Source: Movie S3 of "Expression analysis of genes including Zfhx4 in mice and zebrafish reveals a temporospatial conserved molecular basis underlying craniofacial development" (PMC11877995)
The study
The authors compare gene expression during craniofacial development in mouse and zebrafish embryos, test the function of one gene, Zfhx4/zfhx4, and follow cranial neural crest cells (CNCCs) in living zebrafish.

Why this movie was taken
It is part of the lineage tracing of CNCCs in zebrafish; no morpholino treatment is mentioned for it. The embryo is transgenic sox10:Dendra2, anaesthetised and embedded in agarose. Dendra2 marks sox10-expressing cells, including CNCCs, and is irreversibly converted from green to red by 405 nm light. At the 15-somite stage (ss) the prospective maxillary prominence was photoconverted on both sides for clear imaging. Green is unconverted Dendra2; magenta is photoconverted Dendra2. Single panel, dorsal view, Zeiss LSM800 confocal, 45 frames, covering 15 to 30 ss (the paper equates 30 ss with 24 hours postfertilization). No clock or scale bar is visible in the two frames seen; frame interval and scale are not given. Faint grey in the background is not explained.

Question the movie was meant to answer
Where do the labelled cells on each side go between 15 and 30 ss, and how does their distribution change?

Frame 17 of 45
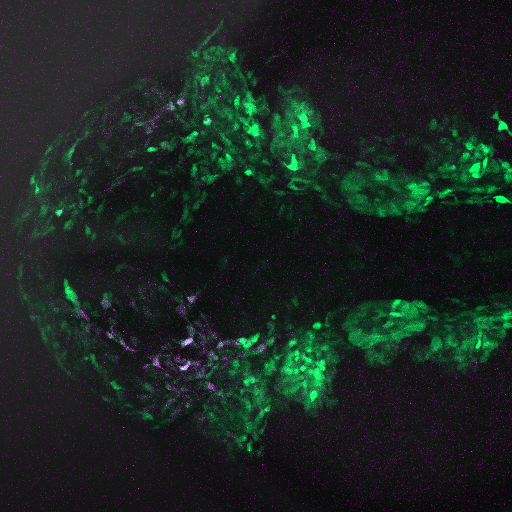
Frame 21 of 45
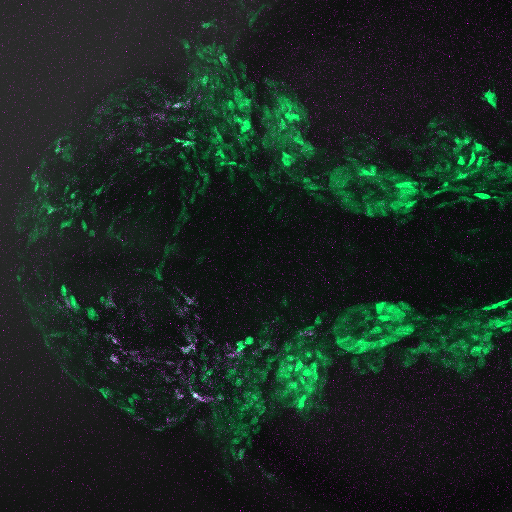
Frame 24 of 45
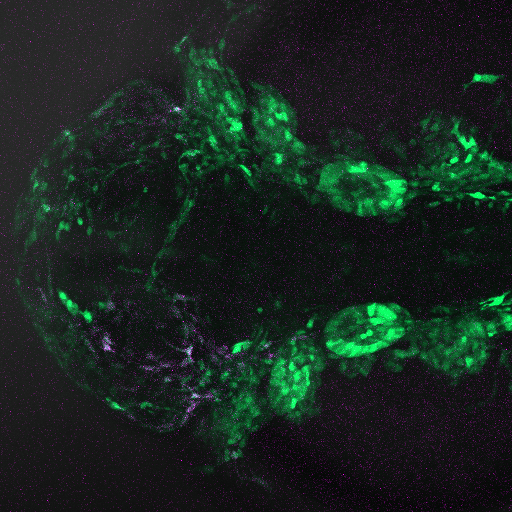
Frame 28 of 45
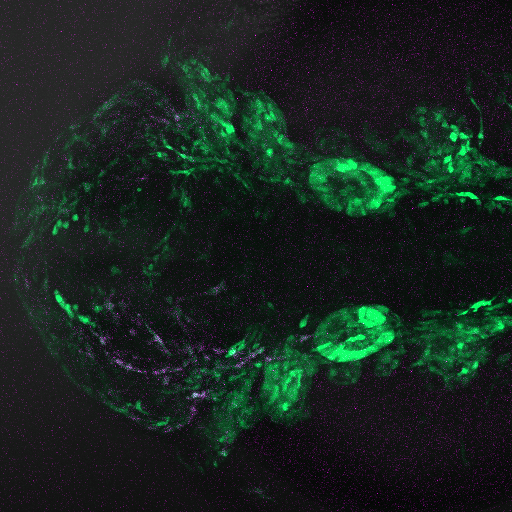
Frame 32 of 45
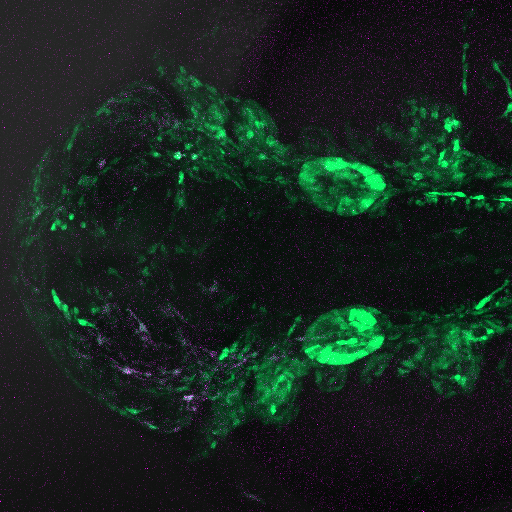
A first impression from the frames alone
Converted maxillary crest goes backward past the hyoid stream, then appears to dock on the ear and ride forward with it. Seen: converted profiles sit beside the bright unconverted cells at frame 16, appear farther back through frame 21, and touch the front of the ear by about frame 26. The ear moves forward throughout, so this first phase runs against tissue flow. From about frame 26 to 42 the tip keeps near-constant contact with the ear and shifts forward by a similar amount, then shortens by frame 45. Known: maxillary crest is expected to go around the eye and into the face, and streams usually stay separate. Inference: a minority may be glial or ganglion-associated precursors following the trigeminal, facial or statoacoustic region. An active phase followed by anchorage fits better than passive drift. I cannot prove that one cell makes the whole journey.

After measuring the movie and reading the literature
Some face-region crest cells crawl backward toward the ear
On two of three labelled head sides in two zebrafish recordings, a few cells from the block expected to form the upper jaw moved backward beside the hindbrain toward the ear and then largely stopped as the ear came forward to them.

What is missing comes first. No marker, z data or later stage exists here, so fate and attachment to the ear are untested. The sample is three labelled sides in two recordings, taken to be two embryos because each covers 15-30 somites in a different view. The strand appears on two of the three. The second side of S3, also converted, shows none; its label was weaker and lay mainly over the eye, so it says little either way.

Most labelled crest does what the paper says and spreads around the eye. A few cells do the opposite. In S3, converted profiles leave the rear of the dense block and reach back, on the brain-facing side of the first-arch and hyoid crest, to the front of the ear. Their rear edge advances while ear, hyoid cluster and neighbouring cells move forward. The direction is robust, but the edge jumps between frames and the speed depends on the window, so S3 alone cannot show one cell making the trip.

S2, the same conversion seen from the side, is better. The corridor starts empty of converted cells. From about frame 8 a bright cell crawls back along an arc of unconverted sox10+ cells until frame 16-17, at about 6.5 px/frame by a rule that needs no hand-linking. The unconverted arc ahead of it drifts forward in 7 of 8 frame pairs, so the cell is not being carried. It then drifts forward, stops and seems to become two bodies. S1, converted elsewhere, has no red in this region. The rearward phase is therefore real, and begins before frame 16.

The docking claim is weaker. After first projected contact in S3 the nearest bright body is almost still while the ear comes to it. From 33 to 39 it does match the ear and outpaces its neighbours, which favours contact or pushing. But by the end a bright body lies clear of the ear, and the S2 body does not move with the ear. An ear catching up with parked cells is the simpler account.

The site is where lateral line, facial and acoustic ganglia assemble and receive crest, so ganglion or glial precursors are the leading guess; otic-region skeleton and vessel-associated cells remain open. The labelled block is broad and may include trigeminal-level crest, so maxillary identity is not established. The passages and the figure of this experiment do not mention or plot the cells. In the papers opened, crest in these ganglia is known; a live rearward route was not found, but two classic fate maps were not opened.

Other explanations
1. Passive drift: against, unconverted neighbours, hyoid and ear move the opposite way; <5%. 
2. Bleed-through or spontaneous conversion: against, no red in the S1 corridor and background red in bright green cells; <3%. The S3 other side is not used as an unconverted control, since it was also converted. 
3. Relay of different cells or depths: cannot be excluded for S3, where the edge jumps and several bodies lie in the strand, about 35% as the account of S3. In S2 one bright cell covers most of the path; 10%. 
4. Docking then towing by the ear: for, S3 frames 33-39. Against, stationary before contact; in S2 the rear body does not move with the approaching ear; a bright body is clear of the ear at the end of S3. Contact and pushing are not separable; about 15%. 
5. Skeletal crest for the otic region: anterior basicranial commissure, prootic and sphenotic contain crest; about 20%. 
6. Vessel-associated cells: a dark gap lies beside the strand; no vessel marker; about 15%. 
7. Broad label: the block runs from above to behind the eye and may include trigeminal-level crest. Likely, and compatible with the best explanation; it means 'maxillary crest goes backward' is not established.

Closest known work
NEAREST, PMC11844535 (opened): crest around and within anterior lateral line, acoustic and trigeminal ganglia at 24-48 hpf, plus a forward shift of the anterodorsal ganglion from 24 to 30 hpf. Same place, adjoining time. Left as new: live rearward movement before 24 hpf of cells from a defined rostral block. 
PMC3498280 (opened): Sox10:cre shows crest in cranial ganglia and some otic-region skeleton; endpoints only, no route. 
PMC3170370 (opened): rhombomere 5 crest lies beside the facial placode; epibranchial glia are assigned to streams 2 and 3, stream 1 staying rostral. Our cells have no fate marker, so this is not contradicted. 
PMC8741273 (opened): photoconverted first-arch crest includes a late neural/glial signature; no tracks toward the ear in passages read. 
PMC3601810 (opened): crest converted at similar stages followed to the nose. 
PMC7774891, PMC3426487 (opened): palate crest; no rearward cells in passages read. 
Schilling and Kimmel 1994 and Dougherty 2012 fate maps were not opened and could already contain this.

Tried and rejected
Bleed-through. Passive carriage, tested with hyoid, ear and neighbouring unconverted cells. Hand-linking bias: rule-based edge agrees in S2 and in sign in S3, with lower speed over wider windows. Frame differences smooth at 10-14 grey levels, no splice or repeat seen. Start at frame 16: rejected; profiles lie behind the block by about frames 12-15 in S3 and 8-10 in S2. S3 other side as an unconverted control: withdrawn, it was also converted. S2 ear edge before about frame 24 jumps between structures and was not used. Division in S2 at 32-36: suggestive only. 
CANNOT BE RUN HERE: 3D tracking, single-cell conversion, neuronal, glial or vessel markers, later fate, more embryos. Frame interval not found, so no hourly speeds.

